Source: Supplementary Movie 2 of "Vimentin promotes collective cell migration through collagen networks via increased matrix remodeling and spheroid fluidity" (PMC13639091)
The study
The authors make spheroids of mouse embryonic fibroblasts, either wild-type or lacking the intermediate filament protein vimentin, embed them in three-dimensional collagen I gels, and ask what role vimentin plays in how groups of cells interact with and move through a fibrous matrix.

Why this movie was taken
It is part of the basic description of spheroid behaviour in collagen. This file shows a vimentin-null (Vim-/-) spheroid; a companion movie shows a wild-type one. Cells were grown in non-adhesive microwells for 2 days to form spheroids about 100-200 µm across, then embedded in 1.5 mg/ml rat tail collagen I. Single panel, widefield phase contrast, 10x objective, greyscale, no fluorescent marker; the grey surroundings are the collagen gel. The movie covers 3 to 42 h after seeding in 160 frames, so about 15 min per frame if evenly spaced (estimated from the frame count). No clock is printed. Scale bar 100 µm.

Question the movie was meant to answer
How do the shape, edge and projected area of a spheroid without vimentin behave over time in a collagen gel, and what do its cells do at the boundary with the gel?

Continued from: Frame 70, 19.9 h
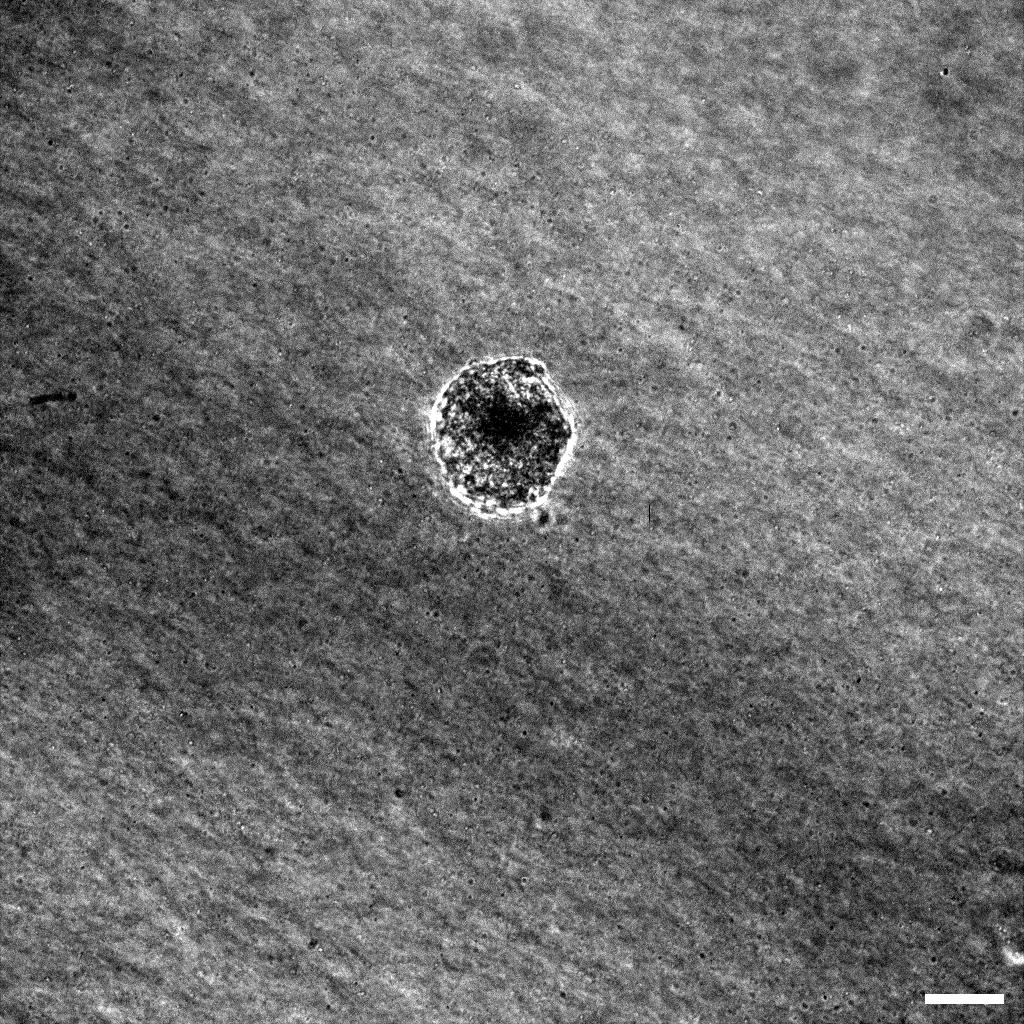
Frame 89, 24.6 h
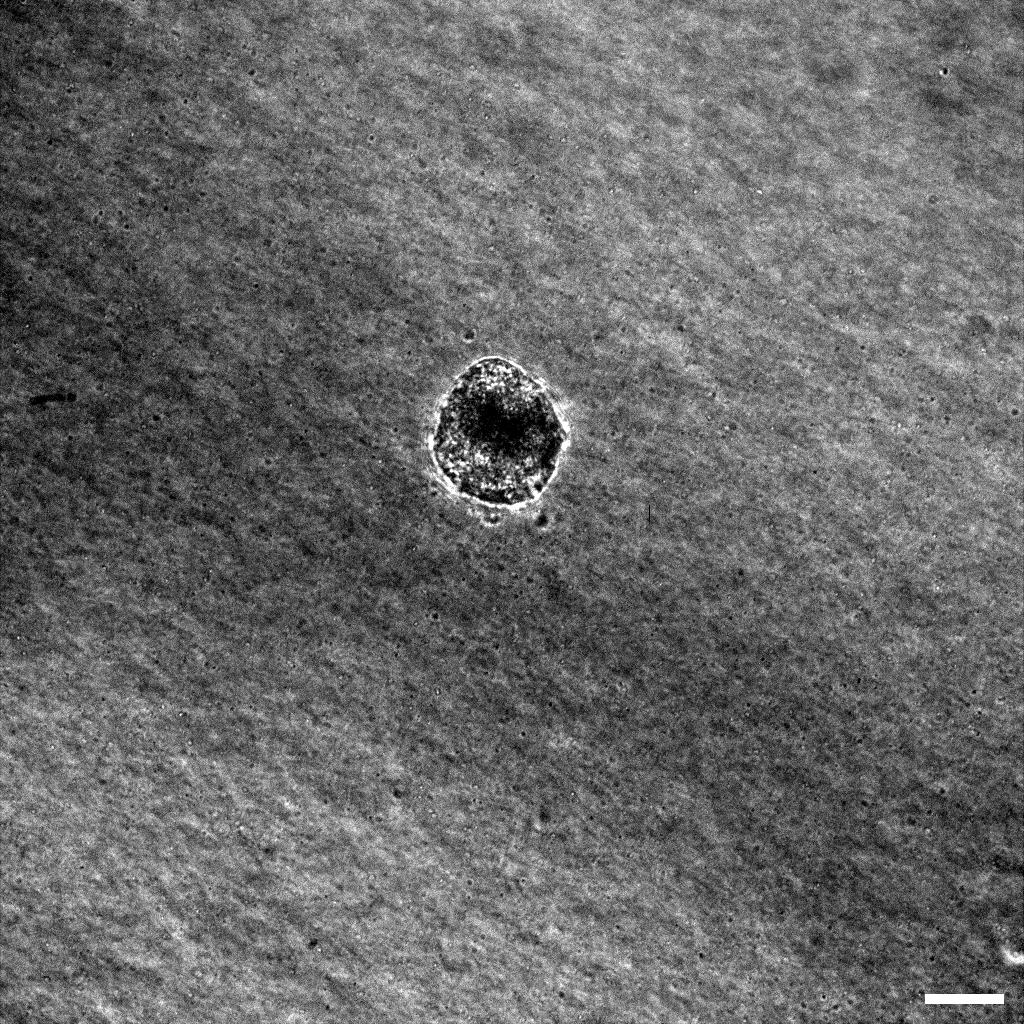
The vimentin-null spheroid is compacting and pulling its collagen in with it, while small rounded cells or fragments are left outside its contracting rim. Two sides draw in by about 10 µm and the old knob's shoulder is absorbed, reducing the projected area by somewhat under a tenth. Over the same interval the inward displacement of nearby gel rises from about 8 to 10 µm, mostly between 22.4 and 23.6 h. Shared actomyosin contraction, transmitted to fibrils by adhesions, probably drives both, although cell shedding could also reduce the area.

On the flank opposite the former knob, a rounded cell or large bleb swells by 20.7 h, stands about 30 µm out at 21.4 h, breaks into a pointed cluster of smaller blebs by 21.6-21.9 h, then flattens and is gone by 23.1 h. As in the earlier episode, the bulge does not become an invading cell.

A new body appears beneath the retreating rim around 22.1 h, near the still-stationary dark one. Another emerges at the opposite pole by 23.1 h and is clearly separated by 24.6 h; it may be a weakly adherent cell or expelled debris. None is spindle-shaped, and the collagen shows no clear radial alignment.

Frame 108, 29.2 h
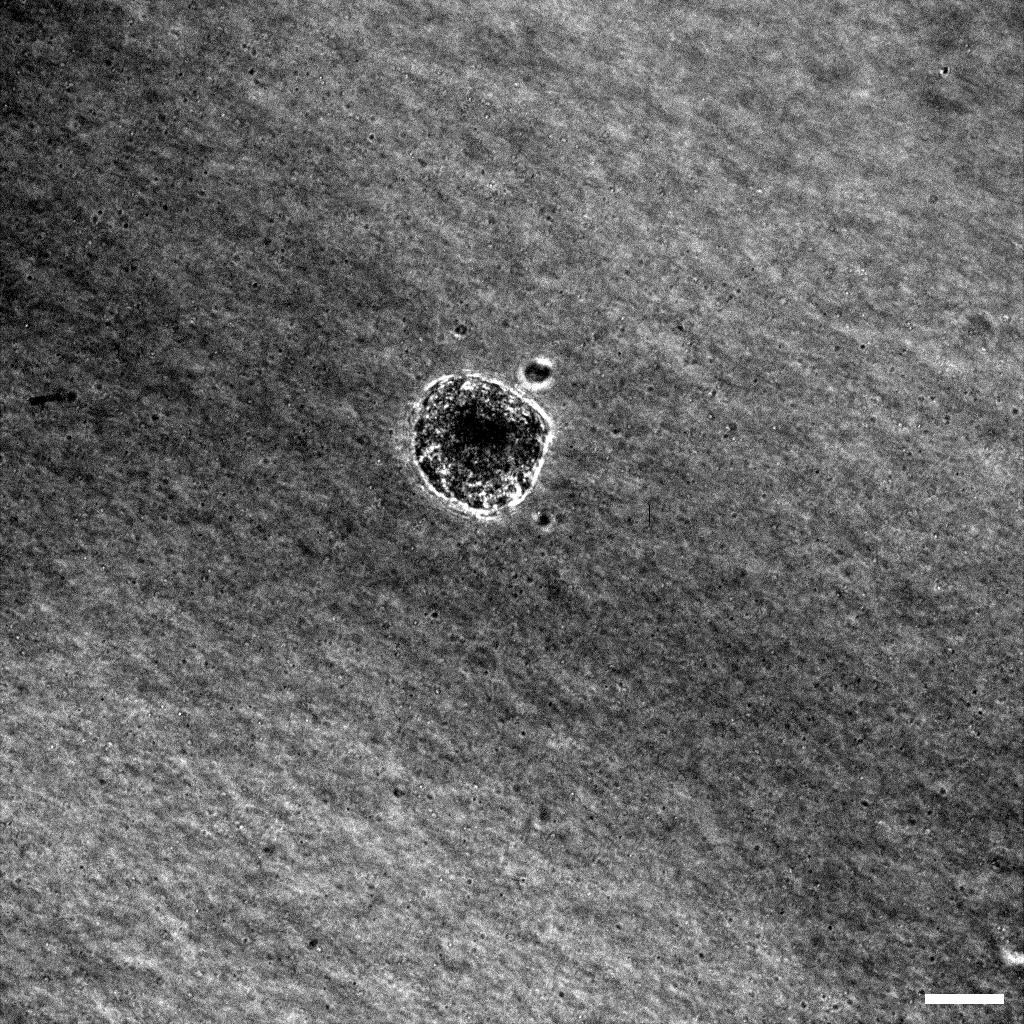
The vimentin-null spheroid moves as a cohesive unit relative to its collagen, sheds one rounded cell and lets its pull on the gel slacken slightly. Its centre shifts by roughly 25 µm, largely between 26.1 and 27.3 h, while projected area barely changes. Gel that had been drawn in by about 10 µm at 24.6 h recoils by about 1 µm, so some adhesions probably let go as the mass moved, but most of the traction is kept. Uneven contraction, rotation or local adhesion could drive the displacement.

By 26.1 h, three rounded bodies about 20-40 µm across bulge along the rim facing the old dark body. The main mass then advances around them, and by 27.8 h the edge is smooth again. Actomyosin tension and cell-cell adhesion probably reabsorbed them, together with the small body that first appeared there at 22.1 h.

At the opposite pole a rounded cell about 25-30 µm across emerges on the rim by 26.3 h and lies free one frame later, having moved about 20-25 µm in some 15 min. It then wanders roughly 30 µm, at times teardrop-shaped, and comes most of the way back by 29.2 h. Such reversals suggest a living, weakly anchored cell, though passive displacement is possible. A second bulge beside it at 28.3 h is reabsorbed within an hour. The collagen shows no clear radial alignment.

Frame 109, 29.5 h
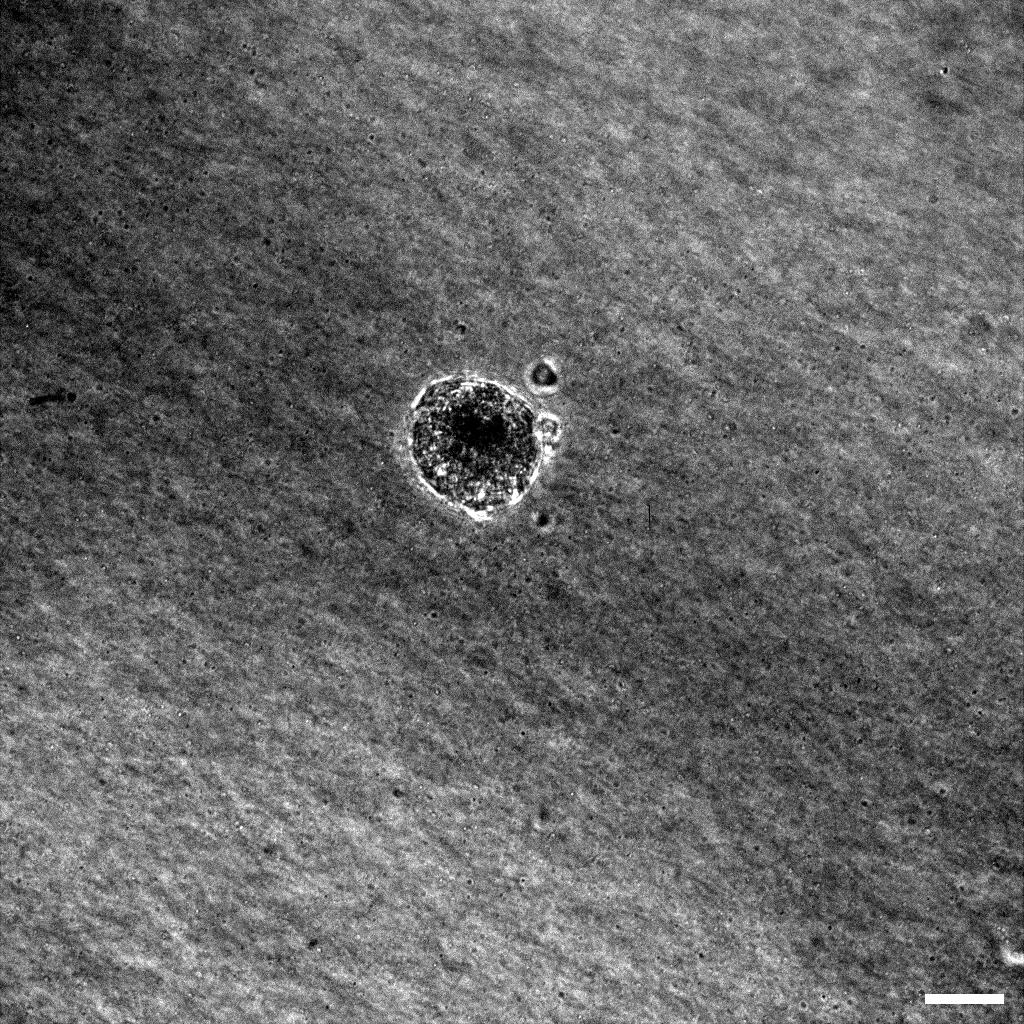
The vimentin-null spheroid is abruptly loosening cells from one flank while the rest of the mass stays cohesive. Within this single step of about 15 min, the angular corner between the two outlying bodies separates into a cluster of small rounded cells or blebs about 50 µm long. The cluster reaches roughly 10-15 µm beyond the former edge, while the core's boundary behind it pulls back by about 15 µm. Such speed fits a local loss of cell-cell grip under actomyosin tension, or blebbing, better than spindle-shaped migration along fibrils. Earlier bulges were reabsorbed, so this one may not last.

The larger detached body rounds up and shifts by about 10 µm, continuing its earlier wandering, while the dark body and gel debris stay put. It could be a living cell moving by an amoeboid-like mode, or one passively displaced by recoil. A small point also sharpens at the pole nearest the dark body, but the collagen shows no clear radial alignment.

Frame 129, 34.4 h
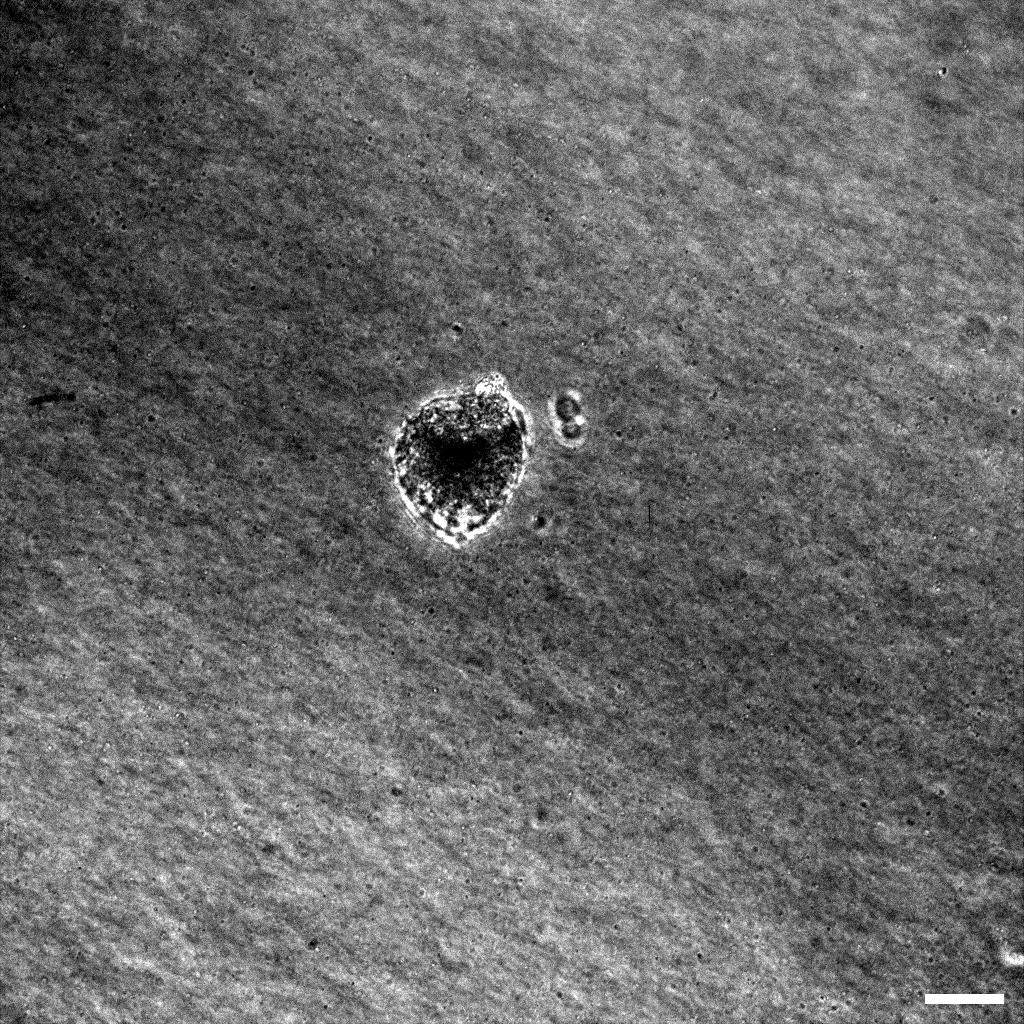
Two rounded vimentin-null cells now travel outside the spheroid as a pair, the clearest sign yet that individual cells can move here. By 30.2 h the larger detached body lies against one that probably came from the loosened cluster, so that release lasted rather than being wholly reabsorbed. By 31.2 h the pair is about 30 µm farther out. The two then drift apart and draw back together until they touch, while the gel-lodged dark body barely moves. This reversible behaviour suggests living, amoeboid-like cells adhering to each other, although passive drift remains possible. Neither becomes spindle-shaped.

The main mass shifts the opposite way by roughly 20-30 µm, mostly between 30.2 and 31.9 h, again as one body with little change in area. The nearby collagen relaxes outward by about 1 µm, to about 8 µm of net inward displacement since 3 h, so the moving mass probably gives up part of its grip while holding most of it. A broad knob swells from one pole at 33.7 h and has shrunk by 34.4 h, as the other pole sharpens and advances about 15 µm. Contraction at one end probably pushes cells toward the other, or the point may be gripping collagen; no radial alignment shows.

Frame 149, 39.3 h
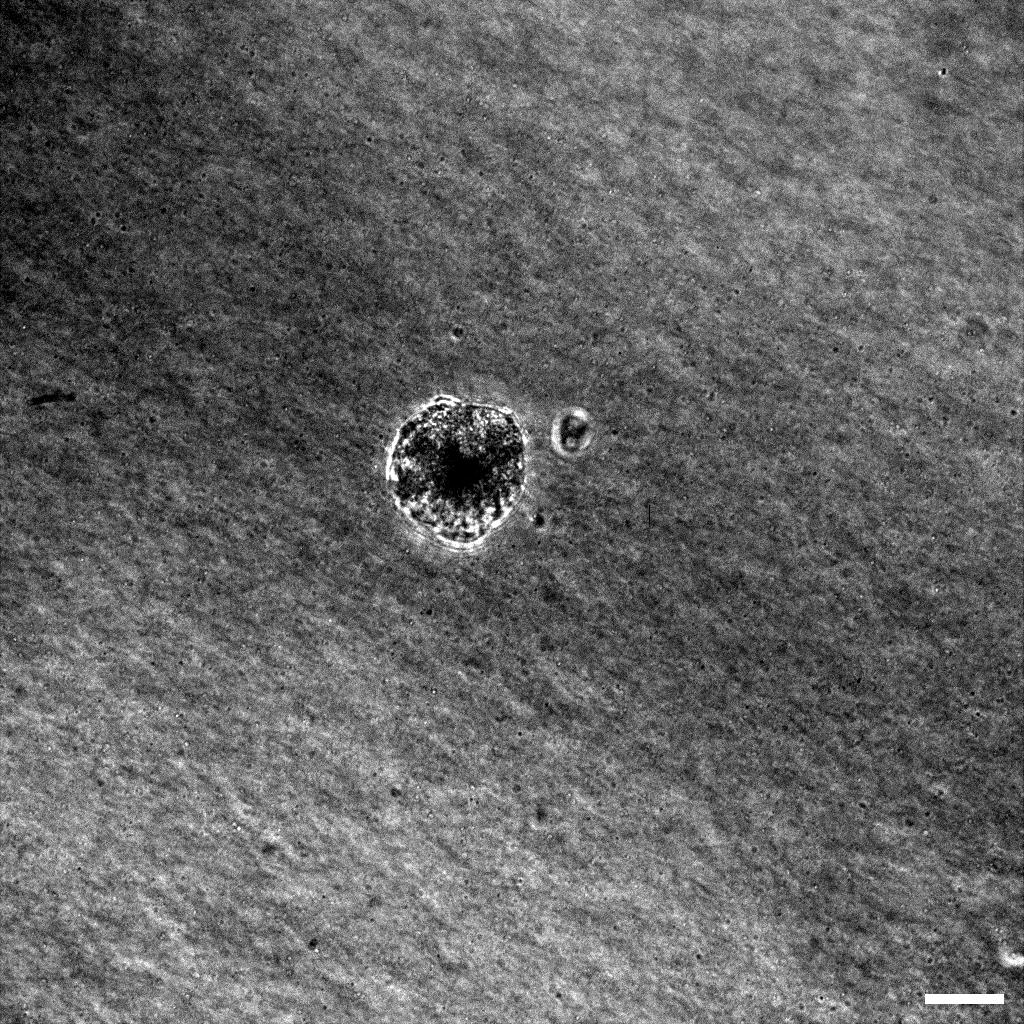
The vimentin-null spheroid keeps extruding and recapturing groups of cells, then settles back into a rounded mass. The knob present at 34.4 h is absorbed by 35.1 h as cells swell from the opposite pole, reaching about 30 µm out by 35.6-36.1 h before being drawn in by 37.6 h. The earlier point at that pole therefore looks more like the start of a bulge than a lasting collagen anchor. As these bulges come and go, nearby gel is drawn in by almost 2 µm more, to about 10 µm at 36.8 h, then eases back by about 1 µm, so traction fluctuates as the mass contracts.

Rounded cells or blebs bulge near the first site from about 35.6 h. By 37.6 h they have become a tapered process reaching close to the detached pair, the most elongated protrusion so far, but it is gone by 38.6 h. A thin spike about 15 µm long on another flank at 35.1 h is briefer still. Actin-driven extension, or transient adhesion to the pair, could explain the process; without lasting grip at its tip, tension probably pulls it back.

The detached pair tightens into a single rounded outline by 39.3 h, through cell-cell adhesion or one cell moving behind the other. Neither cell spreads, and the collagen shows no clear radial alignment.

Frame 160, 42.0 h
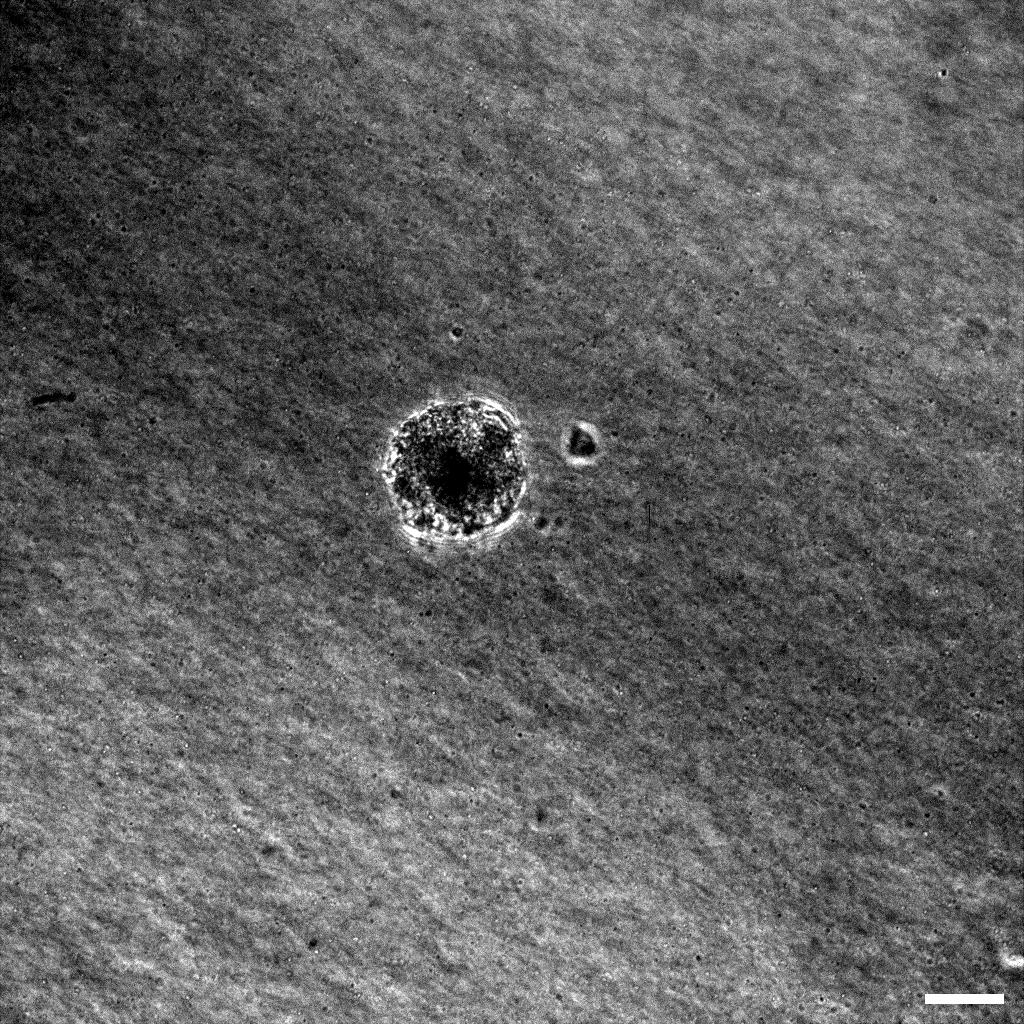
The vimentin-null spheroid ends the movie still cohesive and rounding, with no sustained invasion into the collagen. The peak at one pole smooths away by about 40.8 h, then the opposite pole flattens and draws in by roughly 10 µm. Its width barely changes, so this is mostly reshaping, probably driven by cortical actomyosin tension and cell-cell adhesion. Short spikes of about 10-15 µm stand out from the rim facing the detached pair at 39.8-40.5 h and have mostly gone by 41.5 h. They may be filopodia-like probes or retraction fibres, and none lengthens into a leading process.

The detached pair compacts from an oval into a nearly round outline by 40.8 h, then moves about 20-25 µm, carrying it farther from the spheroid. It becomes a little angular but does not spread, which fits weakly anchored, amoeboid-like cells; passive drift remains possible. A small second body beside the dark one by 42.0 h could be a fragment or material entering focus.

Nearby collagen is still held about 9 µm inward of where it lay at 3 h, without clear radial alignment. Across 39 h these cells have kept cohesion and a modest, sustained pull on the matrix without vimentin. What they lack here is lasting protrusion and elongation into it; only comparison with wild-type can attribute that to vimentin loss.

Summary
Vimentin-null fibroblasts stayed together as one cohesive, contractile mass for 39 h and pulled modestly on their collagen without invading it. Cell-cell adhesion and actomyosin tension, both inferred here, probably kept pulling the surface smooth. A lobed, notched aggregate at 3 h became a rounded one by 14.5 h, with repeated distortions afterwards. Rounded cells or blebs swelled from the rim and most returned: the large knob lasted from about 8 to 18 h and was absorbed by 19.9 h, and a bulge near 21 h was gone by 23 h. Between about 20 and 25 h the spheroid compacted visibly. Nearby gel was drawn inward by about 5 µm by 10 h and 10 µm by 24 h, then held at 8-10 µm. From 26 h the spheroid moved as a unit. One rounded cell left at about 26.5 h; it was joined after the 29.5 h loosening by a second, and the pair ended roughly 45 µm from the rim at 42 h. A tapered process near 37.6 h was the most elongated protrusion, and it lasted about an hour. No spindle-shaped invasion or clear radial collagen alignment appeared.

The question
The movie answers clearly for this spheroid's outline. It goes from lobed to nearly round, its edge stays mostly smooth, and its projected area falls by roughly 15% (3.0, 19.9, 29.5 and 42.0 h); that figure is approximate because focus and halo change. Rounding in depth or cell loss could contribute.

At the boundary, cells bulge, are mostly recaptured and occasionally detach (10.4, 29.5 and 42.0 h), without spreading into the gel. They do grip it, since the gel converges on the spheroid. The companion wild-type spheroid differs sharply: it sends out thin radial processes by about 8 h, ends with long invading strands and detached elongated cells, and draws gel 300-550 µm away inward by roughly 50 µm, against 5-8 µm here. One spheroid of each kind supports, but cannot prove, a role for vimentin. A review reports that vimentin-null embryonic fibroblast spheroids invade and contract collagen less than wild-type [PMC12207734], whereas vimentin-knockout corneal fibroblasts contracted collagen about as much as controls [PMC11240817]. Phase contrast cannot resolve integrins, single fibrils or cell viability.

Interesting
1. Pulling and invading come apart. The gel moves inward on all sides, fading with distance, yet no strand follows. I am confident of the motion; a bead displacement map of another vimentin-null spheroid from the same study also points inward. Traction may be too weak to align tracks, or cells may fail to elongate or open the matrix; a review notes that vimentin-depleted cells can enter laser-cut tracks [PMC12207734]. Reflection imaging, protease assays and such tracks would separate these.

2. The whole spheroid travels. Its centre moves about 70-80 µm between 19.9 and 42.0 h, far more than the gel, whose pull slackens by 1-2 µm between about 25 and 33 h and then partly returns. Adhesions may release and re-form as it moves; moderate confidence. Adhesion reporters with embedded beads would test it.

3. The detached cells stay rounded, wander, separate and rejoin, ending about 100 µm from where the larger one lay at 29.5 h. This suggests amoeboid-like movement with cell-cell adhesion; moderate confidence, since identity during contact is uncertain and passive drift is possible. Membrane and viability labels, with myosin or ROCK inhibition, would test it.

4. Bulges form and are reabsorbed within one to a few hours, or about ten for the knob. Local lapses in adhesion or cortical tension could cause this; moderate confidence, because rolling cells look similar. Mosaic membrane labelling, cadherin and myosin reporters, and vimentin re-expression would help.

